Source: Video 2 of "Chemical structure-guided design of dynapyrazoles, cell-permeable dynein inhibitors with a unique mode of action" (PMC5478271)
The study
The authors design and make chemical compounds intended to act on cytoplasmic dyneins, and test them on purified motor proteins and in living cells. One of the cell tests looks at intraflagellar transport, the traffic of protein particles along the primary cilium, in cultured mouse kidney cells (IMCD3).

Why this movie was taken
It is one of two solvent-control recordings (0.3% DMSO, no compound) to set beside cells given a compound. The cells stably express IFT88, an intraflagellar transport protein, fused to the fluorescent protein mNeonGreen; the signal is shown in greyscale. Cells were kept in low serum for 24 h to promote cilium formation. Single panel, spinning disk confocal, 100x objective, 2 frames per second; the printed clock (min:sec) runs from 00:00 to 01:00. Many frames in the file are repeats. Scale bar 3 µm. The authors take the wider end of a cilium as its base and the other end as its tip.

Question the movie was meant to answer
Without any compound, do IFT88 particles move along the cilium, and if so in which direction, how fast and how often?

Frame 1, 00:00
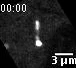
The kidney cell holds IFT88 in three places along one primary cilium: a large pool at the base, a weaker patch just above it, and a bright stretch at the far end. IFT88 is a subunit of the IFT-B complex, which assembles with IFT-A into trains that run between the ciliary membrane and the axoneme's microtubule doublets. From other work, kinesin-2 carries trains toward the microtubule plus ends at the tip, where they are remodelled, and dynein-2 returns them to the base. This traffic delivers tubulin and other cargo and recycles the IFT machinery. Because dynein-2 itself reaches the tip as cargo of anterograde trains, the two directions depend on each other; this solvent control should show their normal speed and frequency.

The base is the wider end, about 1 µm across and saturated, consistent with IFT88 queued around the basal body for entry. The labelled cilium reaches roughly 3.8 µm from there. The patch about 1 µm above the base is probably a train or a few unresolved ones, while the distal 1.6 µm could hold several trains, or material turning around at the tip. The dim gap between them shows that IFT88 is unevenly distributed, but one frame cannot reveal direction or even whether anything is moving.

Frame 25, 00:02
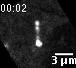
IFT88 is redistributing along the cilium within 2 s, so at least part of this population is mobile. The distal stretch resolves into two accumulations, one at the tip and another about 0.8 µm closer to the base, supporting the earlier idea that it held more than one train. Both then stay almost in place, so they are probably paused or being remodelled, although exchange of material between them would not be visible. A faint tail now extends basally from the second. It could be retrograde material leaving or an anterograde train arriving.

Near the base, the patch shifts about 0.3 µm toward the pool within the first second and joins it, a candidate dynein-2-driven return. A dim patch then separates from the pool, perhaps a train entering the cilium. Both displacements are close to the resolution limit, so neither direction nor speed is yet secure. The saturated base would hide small gains or losses of IFT88.

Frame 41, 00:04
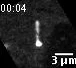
IFT88 is leaving its two distal accumulations and spreading along the shaft, so the pause suggested earlier was brief, at least for the second one. By 00:03 that accumulation has lost its compact form and weaker signal bridges the former gap to the base. The tip then dims over the following second, until IFT88 forms a fairly even stretch from the tip about 2 µm down the shaft. Loss at the tip with gain below it fits remodelled trains departing under dynein-2, but anterograde trains entering the gap would fill the same space, and a small tilt or focus change could contribute to the dimming.

Near the base, the bridge breaks again and leaves a small spot about 1 µm above the pool, close to where the dim patch lay at 00:02. It could be that patch held back or a new train. In other mammalian cells, trains cover a few tenths of a micrometre between frames, so closely spaced ones readily blur together here. No single train can yet give a reliable speed.

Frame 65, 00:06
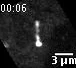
IFT88 is gathering again at both ends of the shaft while its middle empties. By 00:05 the even distal stretch has resolved into a compact tip accumulation and a weaker one about 0.9 µm below it. The second then fades almost in place, leaving its material dispersed, merged with neighbouring trains or partly out of focus. Because the tip recovered within a second, its earlier dimming was not a lasting departure of IFT88; anterograde trains may have refilled it.

The largest change is just above the base, where a dim patch brightens beside the pool from late 00:05 and by 00:06 forms a strong body centred about 1.1 µm from the pool's centre. Its distal edge seems to move outward, making it the best candidate yet for a kinesin-2-driven train entering the cilium. Retrograde trains bunching before exit could look similar, since the mid-shaft dims meanwhile. A uniform focus change would not brighten this region while dimming its neighbour.

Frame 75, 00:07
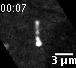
Kinesin-2 is probably carrying the front of the basal IFT88 body out into the shaft, which supports the reading of that body as an entering train. Its outer edge advances slightly further, to about 1.5 µm from the pool's centre by 00:07. Half a second later the stretch just behind that edge has emptied to a clear gap, and a compact accumulation stands at about 1.8 µm, brighter than anything in the mid-shaft before. The front has most likely split off and moved on.

Faint mid-shaft IFT88 also seems to drift basally, from about 2.2 to 2.05 µm, and may add to the same spot under dynein-2, so one position does not yet settle its direction.

The rest of the body stays close to the pool as the narrow neck below it fills in. Its apparent retreat of about 0.3 µm is then mostly the loss of its front, although some IFT88 may have fallen back, and fresh supply from the saturated pool could also fill the neck.

The tip dims modestly while a weak tail stays below it, perhaps IFT88 leaving after remodelling, but it has flickered this much before.

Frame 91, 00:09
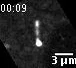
The cilium now gives the clearest sign yet of kinesin-2-driven anterograde transport. The mid-shaft IFT88 accumulation of 00:07 moves tipward as a compact spot, closing its distance from the tip from about 1.6 to 1.1 to 0.75 µm in two consistent half-second steps. By 00:09 it has merged with the tip accumulation, which is brighter and extended basally, as expected if a train has arrived for remodelling. The speed is about 0.9 µm/s over four positions, and the path runs back to the basal body, which fits a train that split from it.

That is faster than the 0.40–0.45 µm/s averages reported for other IFT proteins in these kidney cells (PMC4171540), though one run is not an average.

By late 00:08 the body above the pool has shortened and a weak spot lies about 1.3 µm from the pool's centre; by 00:09 a patch lies about 1.85 µm out, where the first train first stood apart. It is probably a second train following by about 1.5 s, although some of the body may have rejoined the pool. No retrograde train can be followed here.

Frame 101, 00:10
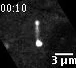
The IFT88 that reached the tip region by 00:09 now completes its arrival. Within half a second the elongated distal accumulation becomes a round cap at the very end, and it stays compact through 00:10. This supports the anterograde reading and probably reflects the kinesin-2 train running out of axoneme and joining material being remodelled, although loss from the accumulation's basal side would also shorten it.

The second train keeps moving tipward. From about 1.85 µm from the pool's centre at 00:09 it shifts to about 2.1 half a second later and about 2.5 by 00:10, where it is a weak maximum some 0.9 µm below the cap with fainter IFT88 trailing toward the base. Counted from late 00:08, that is roughly 0.8 µm/s, close to the first train. It grows more diffuse on the way, so some retrograde material leaving under dynein-2 may be mixed in.

The pointed extension of the basal pool retracts by about 0.2 µm, either feeding IFT88 into the lower shaft or rejoining the pool.

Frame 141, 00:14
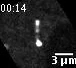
The second anterograde train proposed at 00:09 probably reaches the tip: IFT88 just below the cap draws up into it by 00:11, leaving a longer, brighter tip accumulation and a depleted upper shaft.

The base then seems to launch more material. A stub extends from the pool by 00:12, and soon afterwards a spot stands apart about 0.95 µm from the pool's centre. By late 00:13 weak IFT88 has appeared at about 1.75 µm, roughly where a kinesin-2 train leaving that spot would be.

Meanwhile the cilium gives its first good candidate for dynein-2-driven retrograde transport. A small spot about 0.9 µm below the tip at 00:13 moves basally, to about 1.2 µm half a second later and 1.45 µm by 00:14, roughly 0.4 µm/s, while tip and base hold nearly still. At 00:14 the spot is brighter than on its way down, so the outgoing train and the returning one are probably passing there, unresolved. The tip does not dim, so the departing train took little IFT88 or arrivals replaced it.

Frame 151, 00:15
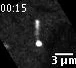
Two IFT88 populations now separate from the bright spot of 00:14, which fits trains passing in opposite directions. One continues basally: a weak spot lies about 1.6 µm below the tip half a second later and about 1.95 µm below it at 00:15. Together with its earlier positions this makes a steady return at about 0.4 µm/s, probably driven by dynein-2, and similar to the 0.39–0.46 µm/s retrograde averages reported for other IFT proteins in these cells (PMC4171540).

The other moves tipward. A shoulder appears about 0.85 µm below the tip and has brightened about 0.6 µm below it by 00:15, as expected if kinesin-2 is bringing up the train that stood just above the base at 00:12. It overlaps with the tip accumulation, which shortens and dims a little, so some of this upper-shaft IFT88 may instead be leaving after remodelling.

At the base, the pointed extension disappears and the pool rounds up while faint IFT88 passes through the lower shaft. That suggests release of another small train, though the extension may simply have rejoined the pool.

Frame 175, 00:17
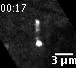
A second retrograde train probably starts out here while the first reaches the base. After the tip draws into a compact cap, a distinct IFT88 spot resolves about 1.05 µm below it late in 00:16. It holds there for half a second, then lies about 1.35 µm below the cap half a second later, while the cap keeps its position, so tilt or drift is an unlikely cause. Weak signal still links the two, as if a remodelled train were leaving more material behind it. The spot may have paused before dynein-2 took over; with only one clear step, its speed is not yet measured, and an incoming train blending into it could mimic the shift.

The shoulder seen at 00:15 fades within about a second, probably by joining the tip, which suits its anterograde reading.

The earlier retrograde train lies about 1.35 µm from the pool's centre at 00:16. A small spot about 0.85 µm from the pool at 00:17 is where its 0.4 µm/s path would bring it, as the mid-shaft clears behind. It is probably that train arriving, although one preparing to enter would look similar.

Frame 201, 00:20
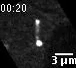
The cilium is probably carrying a dynein-2-driven retrograde train most of the way home. The IFT88 spot lies about 1.35 µm below the tip at 00:17, 1.55 at 00:18, 2.1 at 00:19 and 2.25 half a second later. By 00:20 its likely successor is about 2.65 µm below the tip and 1 µm from the pool's centre. The shift is steady while tip and base hold still, at about 0.5 µm/s, slower than the first anterograde train and similar to the earlier return. The spot weakens on the way, so a new train leaving the base could account for the last position.

The basal spot of 00:17 shrinks into a point on the pool by 00:18, as expected if the earlier retrograde train has delivered its IFT88 there.

Behind the retrograde spot, diffuse IFT88 lingers in the upper shaft and by 00:20 gathers into a broad patch about 1.4 µm below the tip, direction unresolved. The tip stays bright, so the train took only a small share or arrivals replaced it.

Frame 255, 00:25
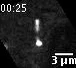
The retrograde train followed since 00:17 probably finishes its return early in this interval. Its spot above the base loses its compact form within half a second of 00:20 and is replaced by a point on the pool by 00:21, as expected if dynein-2 delivered that IFT88 to the base, although the saturated pool hides any gain.

The broad patch left unresolved at 00:20 draws closer to the tip and blends into a taper below it by 00:22, which favours anterograde movement without giving a speed.

IFT88 then collects in the upper shaft. A spot resolves about 1.0 µm below the tip at 00:23 and stays within 0.1–0.2 µm of that position until 00:25, while growing brighter and longer. It is probably a paused train or a meeting point for several. Weak IFT88 fills the lower shaft at 00:24 and clears by 00:25, so kinesin-2 may have brought material up from below, but departures from the still-bright tip could also feed it.

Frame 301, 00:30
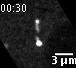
Dynein-2 is probably carrying another retrograde train away from the tip. Late in 00:26 a compact IFT88 spot lies about 0.6 µm below the tip accumulation. The spacing then grows to about 0.7, 0.8, 0.95 and 1.05 µm by 00:29, and by 00:30 the spot has spread into a weaker streak ending about 1.4 µm down. The tip and base hold still, which argues against tilt. The shift averages only about 0.2 µm/s, half the speed of the two earlier returns, perhaps because the train has not fully separated from material being remodelled.

Before this, the accumulation paused at 00:25 draws up into the tip region, probably finishing its anterograde trip and supplying IFT88 for the departure; a single train reversing direction is possible too.

A fainter, more diffuse group of IFT88 moves basally ahead of it. It stretches down from about 2 µm from the pool's centre at 00:27; its trailing edge then retreats from about 1.7 µm at 00:28 to 1.5 at 00:29 and 1.1 at 00:30, roughly 0.3 µm/s, leaving a short stub on the pool. That fits material returning to the base, though a train forming for entry could add to the stub.

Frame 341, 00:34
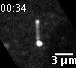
The retrograde train followed since 00:26 probably runs nearly to the base under dynein-2, passing an anterograde train on the way. The end of the streak below the tip tightens into a spot lying about 1.45 µm from the tip at 00:31, 1.65 half a second later and 1.8 at 00:32, faster than its slow start, while tip and base hold still.

At 00:31 a bright point extends from the pool, and by 00:32 IFT88 occupies the lowest micrometre of shaft, as if kinesin-2 were launching a train. Late in 00:32 a bright spot appears about 1.5 µm from the pool's centre, where both paths meet; it brightens well beyond either train alone, which favours overlap.

The spot then divides. By late 00:33 one part lies about 1.7 µm from the pool and the other about 1.15. At 00:34 a weak accumulation sits about 0.9 µm above the pool, the probable end of the retrograde run, which averages about 0.4 µm/s from 00:30. The outgoing part lies near 2.0 µm in a shaft that is now nearly even. Two trains that met and turned back would look the same, because the label cannot tell them apart.

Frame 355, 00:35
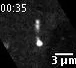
Kinesin-2 is probably carrying IFT88 out of the mid-shaft toward the tip, completing the separation from the retrograde train it passed. Weak IFT88 about 1.6 µm below the tip at 00:34 becomes a broad patch in the upper shaft half a second later. By 00:35 its brightest part lies about 0.85 µm below the tip, and its trailing edge also shifts tipward as the shaft beneath it empties. Followed from late 00:33, the material covers about 1.2 µm in 2 s, roughly 0.6 µm/s, somewhat slower than the first anterograde train, although its early positions are diffuse.

Over the next half second the spot brightens and slows, about 0.65 µm below the tip with a weak tail. The train, or several bunched together, is probably pausing before remodelling. The tip dims slightly, so dynein-2-driven departure could also feed this spot.

The weak accumulation above the pool becomes a brighter stub joined to it. The retrograde train is probably docking there, although a new train assembling would look the same; the stub's nearly fixed outer end does not distinguish them.

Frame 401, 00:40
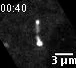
Dynein-2 is probably drawing IFT88 slowly away from the tip region, though no single train separates cleanly. The accumulation paused below the tip brightens by 00:36, blends with it into one tapered stretch, then resolves as a spot about 0.8 µm down at 00:37 and 1.0 µm by 00:38, compared with 0.65 µm at 00:35. It then disperses, and a weaker shoulder lies about 1.0 µm down at 00:39. That drift is only about 0.1 µm/s, so it may reflect IFT88 trains being remodelled and exchanged rather than steady transport. By 00:40 the tip is a bright, compact cap above weak signal reaching about 1.8 µm down; some IFT88 probably joined the tip while some spread basally.

The stub at the base shrinks into the pool by late 00:36, favouring docking of returned IFT88 over assembly of a train. A new, stronger body then grows from the pool into an almost empty lower shaft. Its outer edge advances from about 0.75 µm from the pool's centre at 00:39 to 0.95 half a second later and 1.15 µm at 00:40. Because nothing was descending there to feed it, a kinesin-2 train entering the cilium is the better reading.

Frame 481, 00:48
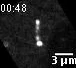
The body above the base at 00:40 breaks up as IFT88 moves up the shaft, which supports the entering kinesin-2 train I favoured. A peak lies about 1.35 µm from the pool's centre late in 00:40 and 1.8 µm at 00:41; by 00:42 IFT88 lines the whole shaft with a spot near 2.5 µm, roughly 0.75 µm/s in all. A patch stays near 1.8 µm, perhaps where this train meets IFT88 creeping down from the tip region. Signal then concentrates distally, about 0.8 µm below the tip at 00:44. A further weak spot climbs from about 2.2 to 2.65 µm between late 00:44 and late 00:45, near 0.5 µm/s, and blends into a taper by 00:46 while the tip stays bright.

Two accumulations then form in turn just above the pool. The first, at about 0.8–0.9 µm from 00:46, loosens and extends to about 1.5 µm by 00:47, and half a second later weak IFT88 reaches about 2 µm, as if a train had left. A second, brighter body replaces it at the base late in 00:47 and is a compact spot at about 0.9 µm by 00:48. Trains probably wait at this level near the ciliary entrance, although a slight bend there could favour its visibility. By 00:48 spots lie about 0.9 and 1.5 µm below the tip; the lower is probably that outgoing material.

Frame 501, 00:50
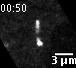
The IFT88 waiting just above the base is probably released into the shaft, with kinesin-2 carrying at least part of it tipward. The compact spot about 0.9 µm from the pool stretches and weakens late in 00:48, and by 00:49 IFT88 lines the shaft continuously. Half a second later the lower shaft has cleared, weak IFT88 stands at about 1.9 µm and the distal stretch is brighter, as if a train had moved up. By 00:50 that weak patch lies near 2.05 µm with its trailing edge also shifting tipward. The path is too diffuse for a firm speed, and some of the material may have fallen back: a bright, tapered stub joins the pool by late 00:49 and persists at 00:50. A new train assembling there would look the same.

Higher up, the spot below the tip moves from about 0.9 to 0.7 µm by 00:49 and merges with the tip accumulation by 00:50, so it is more likely arriving than leaving. The two shifts together suggest successive trains travelling up the cilium about as far apart as the two basal accumulations were.

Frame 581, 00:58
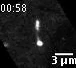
IFT88 is piling up in the distal cilium over this interval, after first being drawn into the tip. By 00:52 the stretch seen at 00:50 has become a compact, bright cap about 0.9 µm long with only weak signal below it, which fits anterograde trains finishing their run and supports the tipward reading of 00:50. The accumulation then lengthens basally, to roughly 1.4 µm by 00:56, while the tip stays bright. Arriving trains may be queuing behind an occupied tip, or remodelled ones may be edging away under dynein-2; this slow growth is not a train speed.

The stub at the base disappears by 00:52 as weak IFT88 lines the shaft, consistent with release of a small train, though it may partly have rejoined the pool. Later a weak train is probably delivered to the tip region. Faint signal fills the lower shaft by 00:56, a spot lies about 1.8 µm from the pool's centre at 00:57, and the shaft clears behind it as its trailing edge moves from about 1.6 to 2.15 µm by 00:58, near 0.55 µm/s. A small spot then partly resolves about 1.1 µm below the tip, extending the distal stretch to about 1.7 µm, so that last lengthening probably comes from arriving IFT88.

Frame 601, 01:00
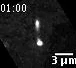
IFT88 is packing into the tip again as the small spot about 1.1 µm below it at 00:58 finishes its approach. The spot blends into the distal stretch within half a second, and by 00:59 the stretch is a shorter, brighter spindle, as expected if kinesin-2 had brought up a train that joined the queue there. By 01:00 its basal half has faded into a weak tail while the tip stays bright, so a little remodelled IFT88 may be departing, though no spot separates.

A stub strengthens on the basal pool late in 00:59, reaching about 0.8 µm from the pool's centre. Returning IFT88 may be docking there, or a train may be assembling.

The minute ends with traffic still active. Without compound, this cilium supports movement both ways: the clearest anterograde run goes at about 0.9 µm/s and others at roughly 0.5–0.75, while three probable retrograde trains return at about 0.4–0.5 µm/s once under way. Merging trains make any count a minimum.

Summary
IFT88, an IFT-B subunit, marks trains that, from other work, kinesin-2 carries to the ciliary tip and dynein-2 returns to the base after remodelling. The cell keeps large IFT88 pools at both ends of a cilium about 3.8 µm long and moves material between them throughout the minute. Two anterograde trains leave the base region in succession, reaching the tip at 00:09 and about 00:11. A first retrograde train leaves the upper shaft at 00:13, probably passes an outgoing train at 00:14 and is near the base by 00:17; a second follows from 00:17 to 00:20. A third starts slowly late in 00:26, meets an outgoing train at mid-shaft near 00:33, and is just above the base at 00:34, while the outgoing train is close to the tip by 00:35. Further tipward runs follow the launches of about 00:39, 00:47, 00:48 and 00:56. The tip flickers but never empties. Motor identities are inferred from direction, since neither motor is labelled.

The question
Largely answered for this cilium. Without compound, IFT88 moves in both directions. The clearest anterograde train runs at about 0.9 µm/s (00:07–00:09), the next at about 0.75, and later, less distinct ones at roughly 0.5–0.75. Three retrograde trains run at about 0.4 (00:13–00:16), 0.5 (00:17–00:20) and 0.4 µm/s (00:30–00:34), the last after a start of about 0.2. Averages reported for other IFT proteins in IMCD3 cells are 0.40–0.45 anterograde and 0.39–0.46 retrograde (PMC4171540), so the returns match and the best outward runs are faster. I can follow about eight outward movements, some only in part, and three clear returns plus one faint one (00:27–00:30). These are minimum counts, because trains merge in so short a cilium. The other control cilium also shows crossing outward and return paths. Control recordings alone say nothing about a compound's effect.

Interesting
IFT88 repeatedly gathers about 0.8–1 µm from the centre of the basal pool (00:17, 00:34, 00:46, 00:48), both when trains arrive and before they leave. This could be a checkpoint near the ciliary entrance, distinct from the queue of assembling trains proposed for the basal pool itself (PMC5451262). Confidence is moderate that the site recurs but low on cause, because a bend could favour visibility there. Co-imaging a transition-zone marker such as CEP290 would locate it.

The tip keeps IFT88 while its accumulation lengthens and compacts (00:52–01:00). It could hold a slowly exchanging reserve or balance rapid arrivals and departures; in Chlamydomonas, arriving trains split and mix at the tip before returning (PMC5662288). Confidence is high for persistence, low for mechanism. Bleaching or photoactivating only the tip would measure turnover.

Bright mid-shaft spots at 00:14 and near 00:33 fit opposing trains passing each other, with each side continuing at about its own speed. Trains that met and turned back would look the same. Confidence is moderate for passing; photoactivating a single train, with faster imaging of longer cilia, would test it.

